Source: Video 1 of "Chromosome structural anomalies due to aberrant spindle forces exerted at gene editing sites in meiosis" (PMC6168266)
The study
The authors overexpress Plk4, a regulator of microtubule-organizing centers, in growing mouse oocytes and test what this does to the acentriolar microtubule-organizing centers (aMTOCs), the spindle and the chromosomes in meiosis I. Mouse oocytes lack centrioles.

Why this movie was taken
It compares early spindle formation in two living oocytes side by side: control (left) and Plk4 OE (right), the latter carrying an mCherry-Plk4 transgene switched on by ZP3-Cre during oocyte growth. Both were injected with EB3-GFP cRNA, which shows microtubules (white/grey). Magenta is mCherry-Plk4, which marks aMTOCs and is present only in Plk4 OE oocytes. Spinning disk confocal imaging; the methods give 10-min intervals for this type of recording. Printed labels run from "Prophase" (the arrest before meiosis resumes) to "NEBD + 4h50", with times in hours and minutes relative to nuclear envelope breakdown (NEBD). No scale bar is visible in the two frames seen.

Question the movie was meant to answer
How do microtubules and the spindle change over time from prophase I exit in a control and a Plk4 OE oocyte, and do the two differ in form or timing?

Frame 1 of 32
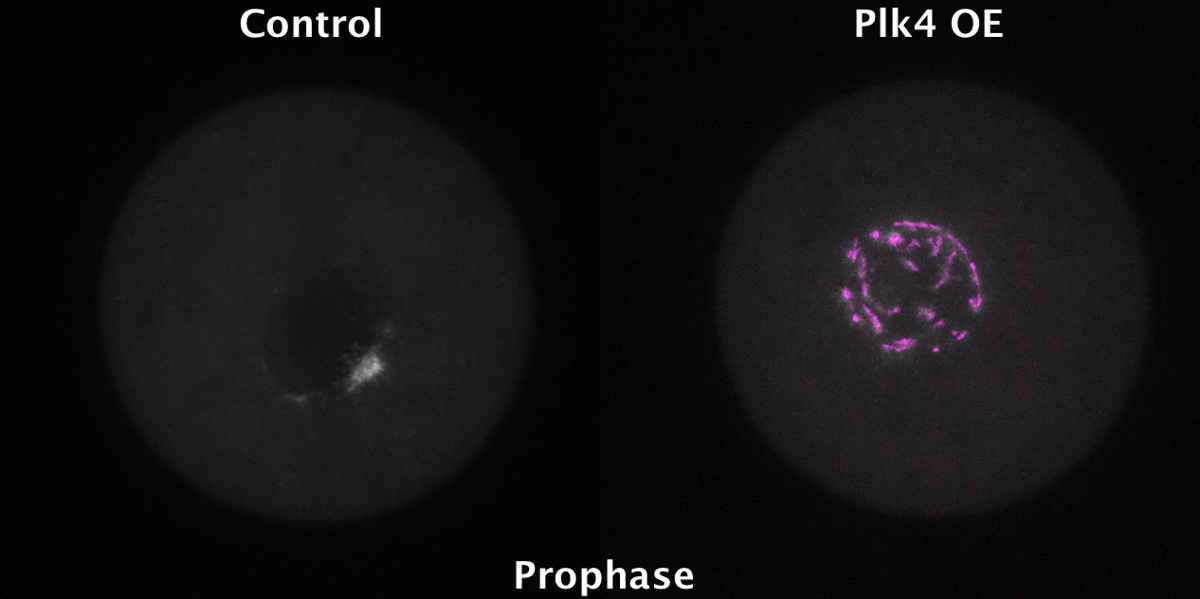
Both oocytes are still in prophase I, but their microtubule-organizing material is already arranged differently. A mouse oocyte builds its spindle without centrioles: aMTOCs, assemblies of pericentriolar proteins, nucleate microtubules. In other work, about three perinuclear aMTOCs are loosened by Plk1 and stretched by dynein into ribbons along the nuclear envelope before NEBD, then fragmented further by kinesin-5 after it (PMC4501430). Their microtubules form a ball around the chromosomes that slowly becomes bipolar. Plk4 helps start microtubule growth when meiosis resumes (PMC5674873), so the experiment asks whether excess kinase changes how, or how fast, this happens.

In the control, the intact nucleus excludes EB3-GFP and appears as a dark sphere. One strong microtubule focus sits against it, with weaker ones nearby, suggesting one dominant aMTOC, although aMTOCs themselves are unlabelled here.

In the Plk4 OE oocyte, mCherry-Plk4 marks about twenty dots and curved ribbons spread over the nuclear surface, outlining a still-round nucleus. Ribbons like these are a normal late step before NEBD, so this oocyte may have entered that step sooner than the control, or may carry extra material accumulated during growth; one frame cannot separate these. A faint EB3-GFP halo surrounds the ribbons and the nuclear disc is not dark as in the control, probably because short microtubules cover the nuclear surface, but no large array has formed yet.

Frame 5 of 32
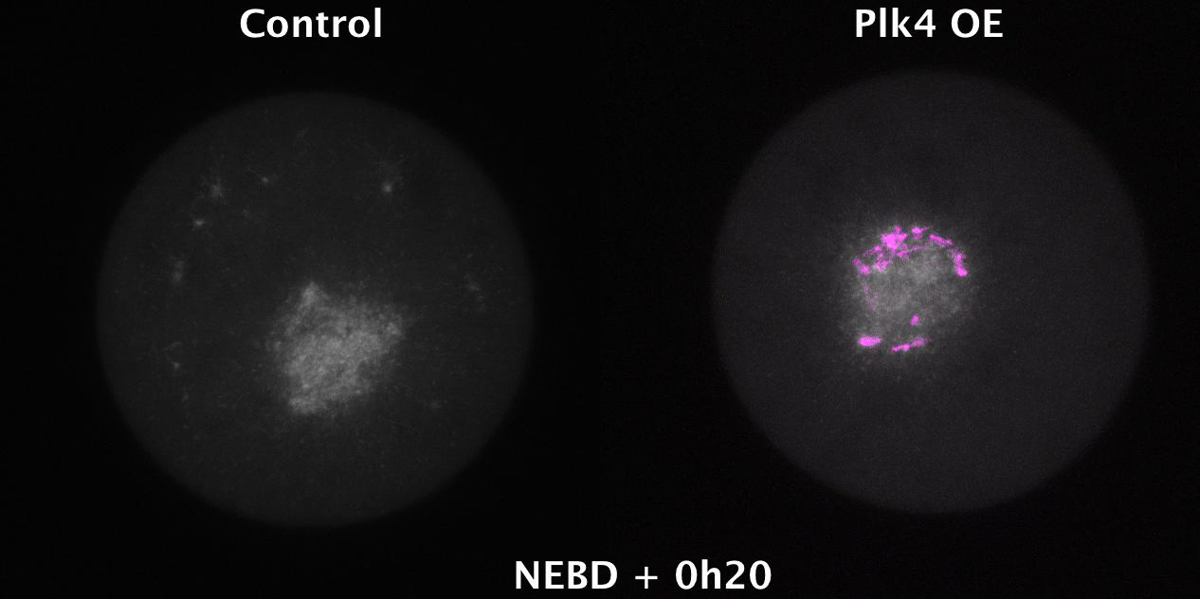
Both oocytes have broken down the nuclear envelope and filled the former nuclear region with microtubules, probably as rising Cdk1 activity and chromosomal Ran-GTP boost nucleation. In the frame before the one labelled NEBD, EB3-GFP is no longer excluded from either nucleus, so both envelopes were probably already leaky. The control still has its dominant focus then, with strands and smaller foci beside it, and builds a loose microtubule mass by NEBD. By 20 min this is denser and angular, has drawn in an outlying focus and has moved about halfway back toward the cell centre. Around ten small asters, probably cytoplasmic aMTOCs, also nucleate microtubules near the cortex.

In the Plk4 OE oocyte, EB3-GFP in the ribbon-bounded region is already more than twice the cytoplasmic level in that early frame, when the control has only scattered foci. Assembly is therefore ahead, although at 10-min sampling a slightly earlier envelope breach could explain part of the lead. mCherry-Plk4 ribbons leave the middle and gather into a large cap and a smaller opposite group, probably sorted by motors along microtubules. The ball between them is compact but not yet clearly bipolar. No comparable cortical asters appear; perhaps aMTOC material is concentrated around the nucleus.

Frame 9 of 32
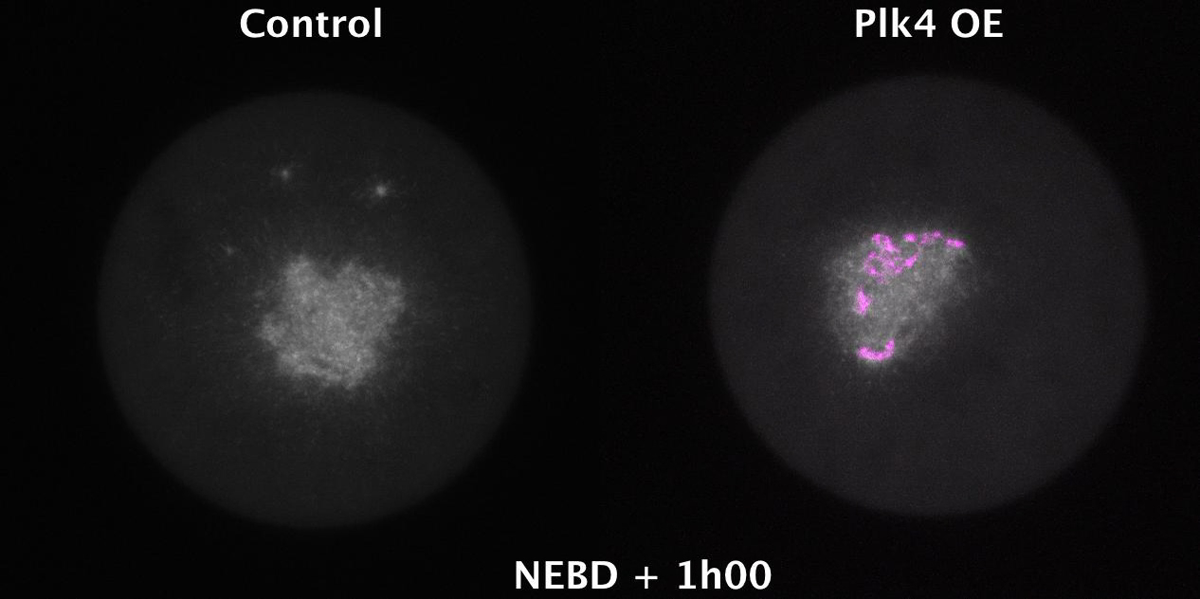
Both oocytes keep building microtubules around the chromosomes, but neither has settled on a spindle axis. The control's mass becomes broader and denser, and its angular outline resolves into several blunt lobes. These are probably microtubules gathered by separate peripheral aMTOCs, with no pair yet dominating. In other mouse oocytes, kinesin-5 slowly sorts such a multipolar ball into two poles. The control's outlying asters fall from many to about three, some lying nearer the mass; dynein may be drawing them in, though some may have dispersed or left the imaged volume.

In the Plk4 OE oocyte, the opposed mCherry-Plk4 groups persist, but unequally. The smaller tightens into a crescent where the microtubule mass tapers, while the larger remains a broad, looped cap over the wide end. By 1 h a separate cluster sits along one side between them. Early polarity is therefore present but incomplete: clustering into a pole has advanced at one end, while the other remains unfocused.

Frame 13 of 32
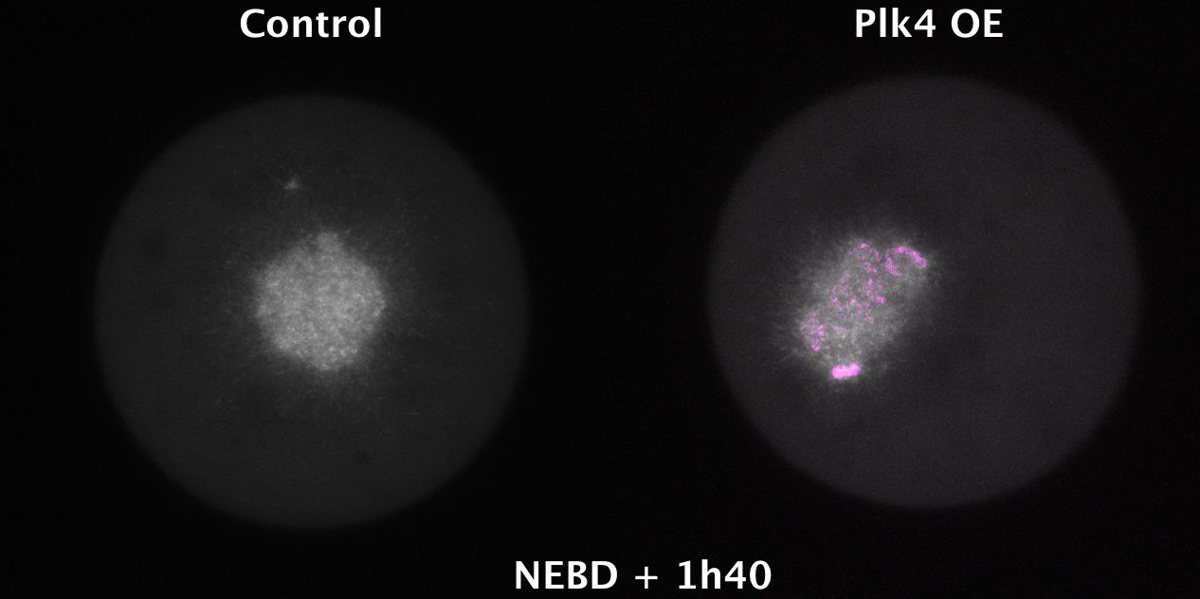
The two oocytes now diverge in form: the control's microtubules pack into a ball with no axis, while the Plk4 OE oocyte's draw in along one. The control's lobes recede into a smaller, denser, almost round mass, as if the separate peripheral arrays were being merged by crosslinking and motor-driven contraction before bipolar sorting. Its brightest outlying aster is lost within 10 min without a visible approach, but a fainter one reaches the edge of the mass by 1h10, which fits capture.

In the Plk4 OE oocyte, the wedge becomes an oblong mainly by narrowing: its aspect ratio rises from about 1.4 to 1.6 with little gain in length. Sideways gathering of microtubules therefore probably contributes more so far than kinesin-5 sliding. The mass also shifts off-centre, from about 0.16 to 0.30 of the oocyte radius, with the crescent side nearing the cortex. The mCherry-Plk4 crescent condenses into a compact bar at that end, and an arc persists at the other. The rest of the former cap loosens into small dots and loops strung through the middle, and the side cluster opens out and shifts toward the bar's end, while the total signal falls by about 40%. aMTOC fragmentation and pole clustering thus seem to proceed together, with some material dispersed below detection or lost. The earlier clearing of the middle did not last, although some dots may overlie the spindle surface.

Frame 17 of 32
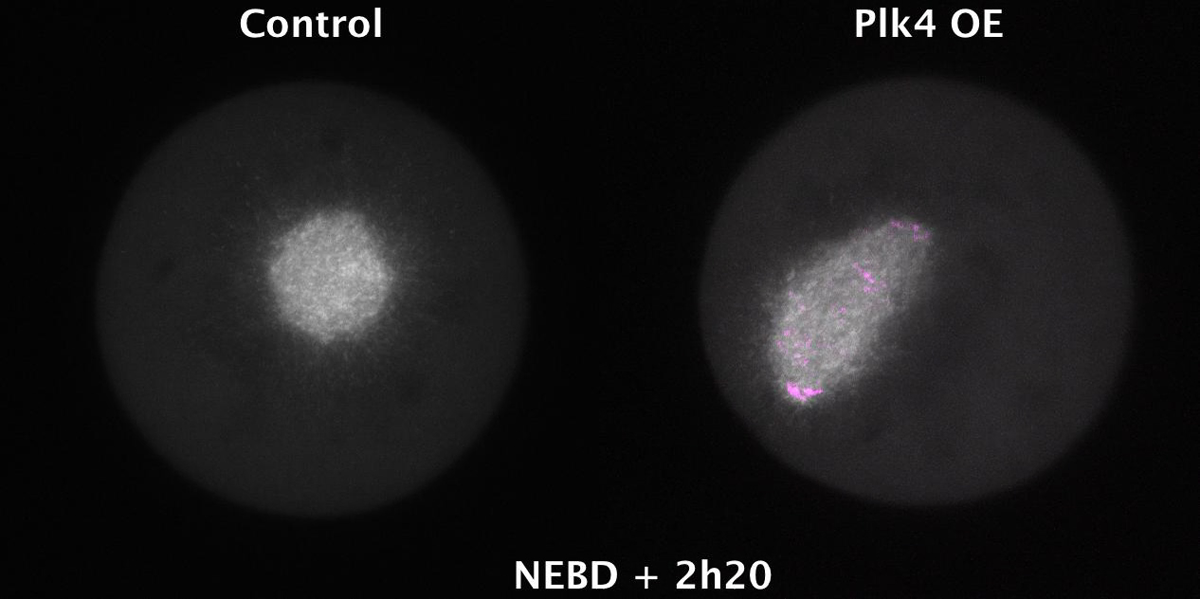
The Plk4 OE oocyte now has a clearly bipolar spindle, while the control still holds a ball. The OE spindle lengthens by about a third with little gain in width, and its microtubules line up along the long axis, as expected if antiparallel sliding outpaces inward forces. Its crescent pole leads toward the cortex, the gap shrinking from about 0.4 to under 0.25 of the oocyte radius, partly by this lengthening and partly because the whole spindle drifts further outward; some rolling of the oocyte cannot be excluded. Loops in the middle largely clear, and a thin mCherry-Plk4 line remains across the far pole. This suggests poleward sorting, but the total signal falls by about half, so some material may have dispersed or left the imaged volume. A mid-spindle cluster and the side cluster remain unsorted. The compact bar splits into two lobes, then spreads into a crescent, perhaps pulled sideways by microtubules: a broad, anastral-type pole rather than a centriole-like point.

The control's ball becomes slightly smaller and smoother with no axis. Its last clear outlying aster fades as it nears the ball and disappears at its edge by 2h10, which supports inward transport and capture for this one.

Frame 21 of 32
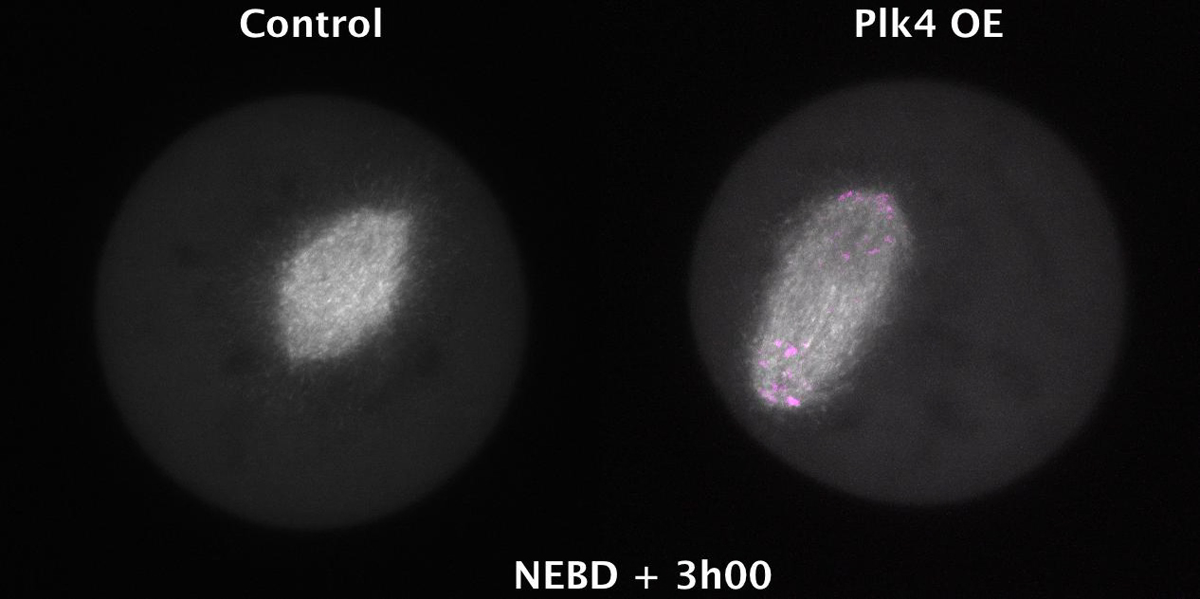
The control oocyte now breaks symmetry and its ball becomes a short bipolar spindle, about an hour and a half after the Plk4 OE oocyte reached similar proportions. One side bulges at 2h30, sharpens into a corner by 2h50 as an opposing corner appears, and by 3h00 microtubules align between two tapered ends, about 1.5 times as long as wide. The poles thus emerge one after the other. Kinesin-5 sliding probably drives the elongation once enough microtubules share an axis, while aMTOCs, unlabelled here, may gather at the ends. Faint microtubules reach outward from the first end, which faces the nearer cortex.

The Plk4 OE spindle lengthens by about a tenth, all of it by 2h40, then holds and evens into a barrel, so outward sliding may be nearing balance with inward forces. The mid-spindle mCherry-Plk4 cluster breaks into dots that appear nearer the far pole, and the side material collects toward the opposite pole, clearing the middle. This strengthens the case for poleward sorting. Yet the compact crescent itself splits into scattered spots by 3h00, so aMTOCs are sorted to each end without being held in one tight focus.

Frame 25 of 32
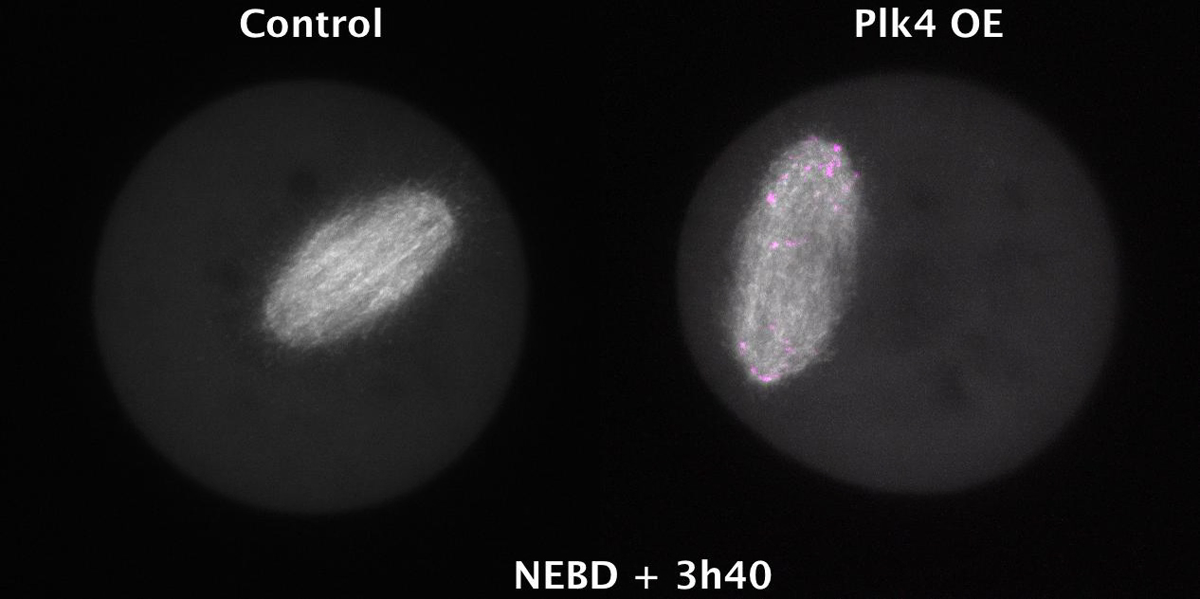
The control oocyte now consolidates its new axis and largely closes the gap in spindle form with the Plk4 OE oocyte. Its spindle lengthens mainly by 3h20, then narrows as microtubules align into nearly parallel bundles, probably through continued antiparallel sliding followed by crosslinking. Lengthening and a slight outward shift bring one pole nearer the cortex, and the two corners broaden into blunt ends. It becomes twice as long as wide more than an hour after the OE spindle did; Plk4 OE therefore appears to advance bipolarity without being required for it.

The Plk4 OE spindle, already off-centre, swings its second pole outward until both poles lie about equally close to the cortex and its axis parallels it; its centre moves from about 0.4 to 0.5 of the oocyte radius. In other mouse oocytes, formin-2 actin pushes the spindle outward (PMC6959240), in one strain mostly after 6 h (PMC6063951), so this shift is early and sideways. The adjacent cortex bulges slightly and flattens on either flank while the control stays round, perhaps because the spindle presses on it or cortical actin responds. mCherry-Plk4 signal falls at the former crescent pole but becomes more prominent opposite, through dispersal or a changed view of the tilting spindle. One flank focus and one mid-spindle focus fall further behind that growing pole, so poleward sorting is not uniform.

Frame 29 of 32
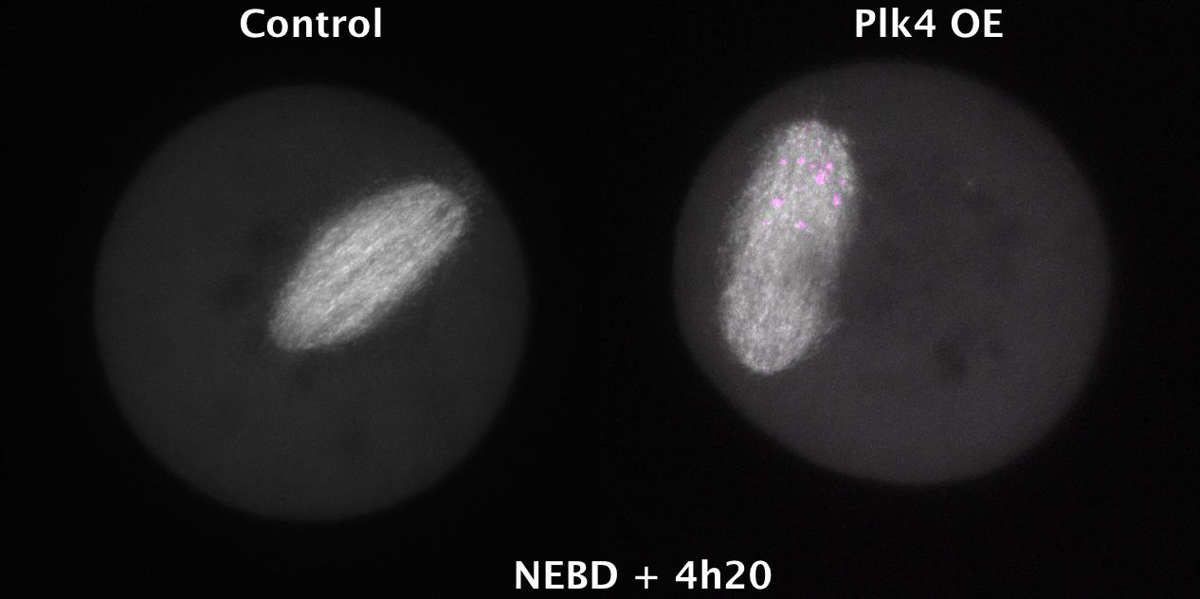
Both spindles now hold a near-steady bipolar form, with sliding and inward forces roughly balanced. The control's becomes slightly longer and slimmer, its bundles straighter. One pole edges nearer the cortex, with faint microtubules reaching into the gap. This small shift along its axis could be the start of migration, which needs actin in other mouse oocytes, but it is too slight to be sure.

The Plk4 OE spindle barely changes length, yet its mCherry-Plk4 becomes lopsided. The former crescent pole drops from several dots to about one by 4h00 and almost none by 4h20, while its microtubules remain ordered. That pole can thus persist without much detectable mCherry-Plk4, although aMTOCs may have tilted out of view; bleaching alone would not spare the opposite half. There, dots lie loosely below the tip, and the flank and mid-spindle foci make no net poleward progress, so sorting seems to have stalled.

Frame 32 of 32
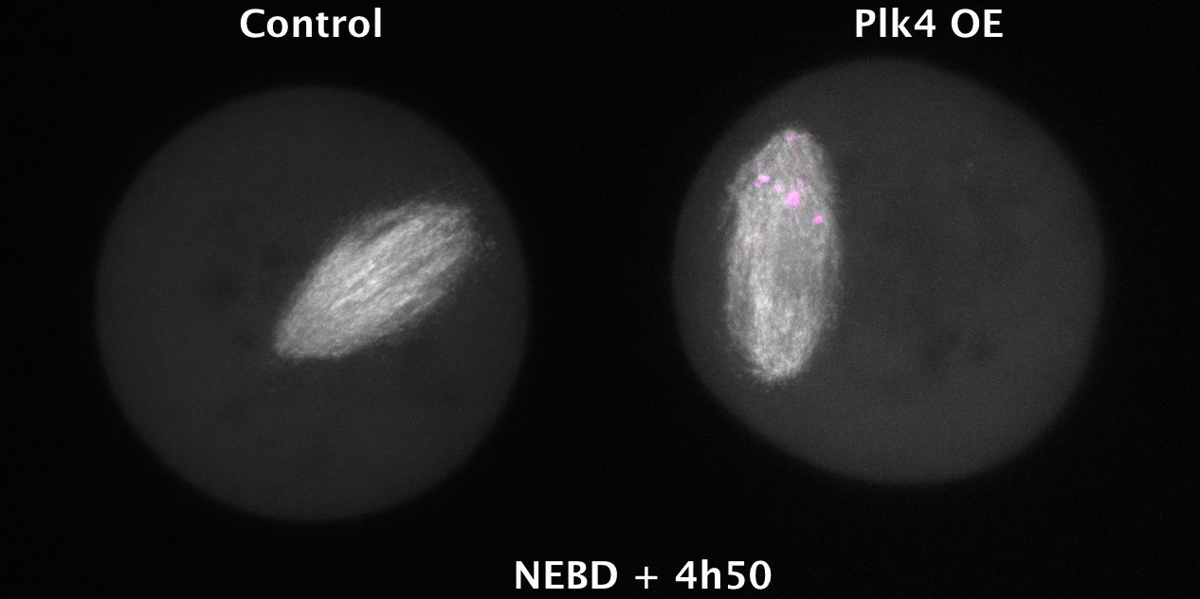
Both oocytes maintain bipolar spindles of nearly constant length, with no anaphase elongation. The control's microtubules gather into thicker, more separate bundles by 4h50, probably through crosslinking; EB3-GFP alone cannot show whether these include kinetochore fibres. Its inner pole tapers while its cortex-facing pole stays broad and frayed. The spindle turns slightly with little net approach to the cortex, so this adds no support for migration.

In the Plk4 OE oocyte, the ends taper as the spindle turns a little further. Two or three mCherry-Plk4 dots reappear at the former crescent pole at 4h30, then vanish by 4h40. That weakens my suggestion that this pole persists without aMTOCs: some probably move in and out of view. At the opposite end, one dot sits at the tip from 4h30, but most remain below it, with fewer, larger clusters by 4h50, perhaps through coalescence.

In this pair, Plk4 OE accompanies earlier bipolarity with incomplete aMTOC sorting, while final spindle form is broadly similar.

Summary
Mouse oocytes lack centrioles, so aMTOCs and, in other work, chromosomal Ran-GTP nucleate a microtubule mass that motors sort into two poles. In prophase, the control had one dominant perinuclear microtubule focus, whereas mCherry-Plk4 marked aMTOC ribbons and dots around the Plk4 OE nucleus, a stretching that normally precedes NEBD (PMC4501430). In the next frame EB3-GFP was no longer excluded from either nucleus, but only the OE nuclear region was full of microtubules. Both oocytes had a microtubule mass by 20 min.

The control's mass was lobed at 1h00, then compacted into a ball that persisted to 2h20. It bulged at 2h30, became a short bipolar spindle by 3h00, and lengthened and narrowed by 3h40. The OE oocyte had opposed, unequal aMTOC groups by 20 min, narrowed into an oblong by 1h40, then lengthened by a third and was clearly bipolar by 2h20, probably because kinesin-5 sliding acted on an axis set early. Its spindle moved off-centre as it formed, and lay parallel to a slightly bulging cortex by 3h40. Its aMTOCs were sorted incompletely, with foci left along the spindle. Both spindles then held near-steady length to 4h50 without anaphase elongation.

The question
The movie answers partly: clearly for this pair, but with one oocyte per condition. Timing differs. The OE oocyte is ahead in microtubule assembly around NEBD (frames 2–5), though 10-min sampling leaves the exact lead uncertain. It becomes oblong by frame 13 and bipolar by frame 17, when the control is still a ball. The control reaches the same proportions about 70–100 min later (bipolar by frame 21). Form differs along the way: ball first in the control, wedge then oblong in OE. By frames 25–32 both are bipolar spindles of broadly similar form. EB3-GFP and mCherry-Plk4 cannot show whether kinase activity causes the advance, nor reveal chromosomes or control aMTOCs. Replicates and a kinase-dead Plk4 would be needed.

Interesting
1. Cytoplasmic asters, around ten at first, appear only in the control from NEBD; at least one faded at the ball's edge as if captured. Excess Plk4 may concentrate aMTOC material at the nucleus. Low confidence: one pair, limited imaged volume. Test: count pericentrin foci in whole oocytes, with and without dynein inhibition.

2. Detected mCherry-Plk4 falls by about two-thirds between 1h20 and 2h10, while the OE poles are forming, then holds until 3h20; later it almost vanishes from one pole whose microtubules stay ordered. A drop followed by a plateau does not look like steady bleaching. aMTOCs may fragment below detection, or Plk4 may leave or be degraded, as bipolarity is set up. Moderate confidence in the decline, low in its cause: tilt, bleaching and display overlap with brighter microtubules contribute, and dots briefly reappeared at 4h30. Test: co-image pericentrin in full volumes with bleaching controls, and inhibit Plk4 after bipolarization.

3. The OE spindle moves from about 0.16 of the oocyte radius off-centre at 1h00 to 0.38 by 2h10 and 0.5 by 3h40, crescent pole first and then turning parallel to the cortex, which changes shape beside it. The control instead centres, then moves only modestly outward along its axis. Early bipolarity or uneven poles might alter positioning. Low confidence: one pair, and rolling or viewing angle could contribute. Test: track spindles in 3D through polar body extrusion in many oocytes, with and without actin inhibition.

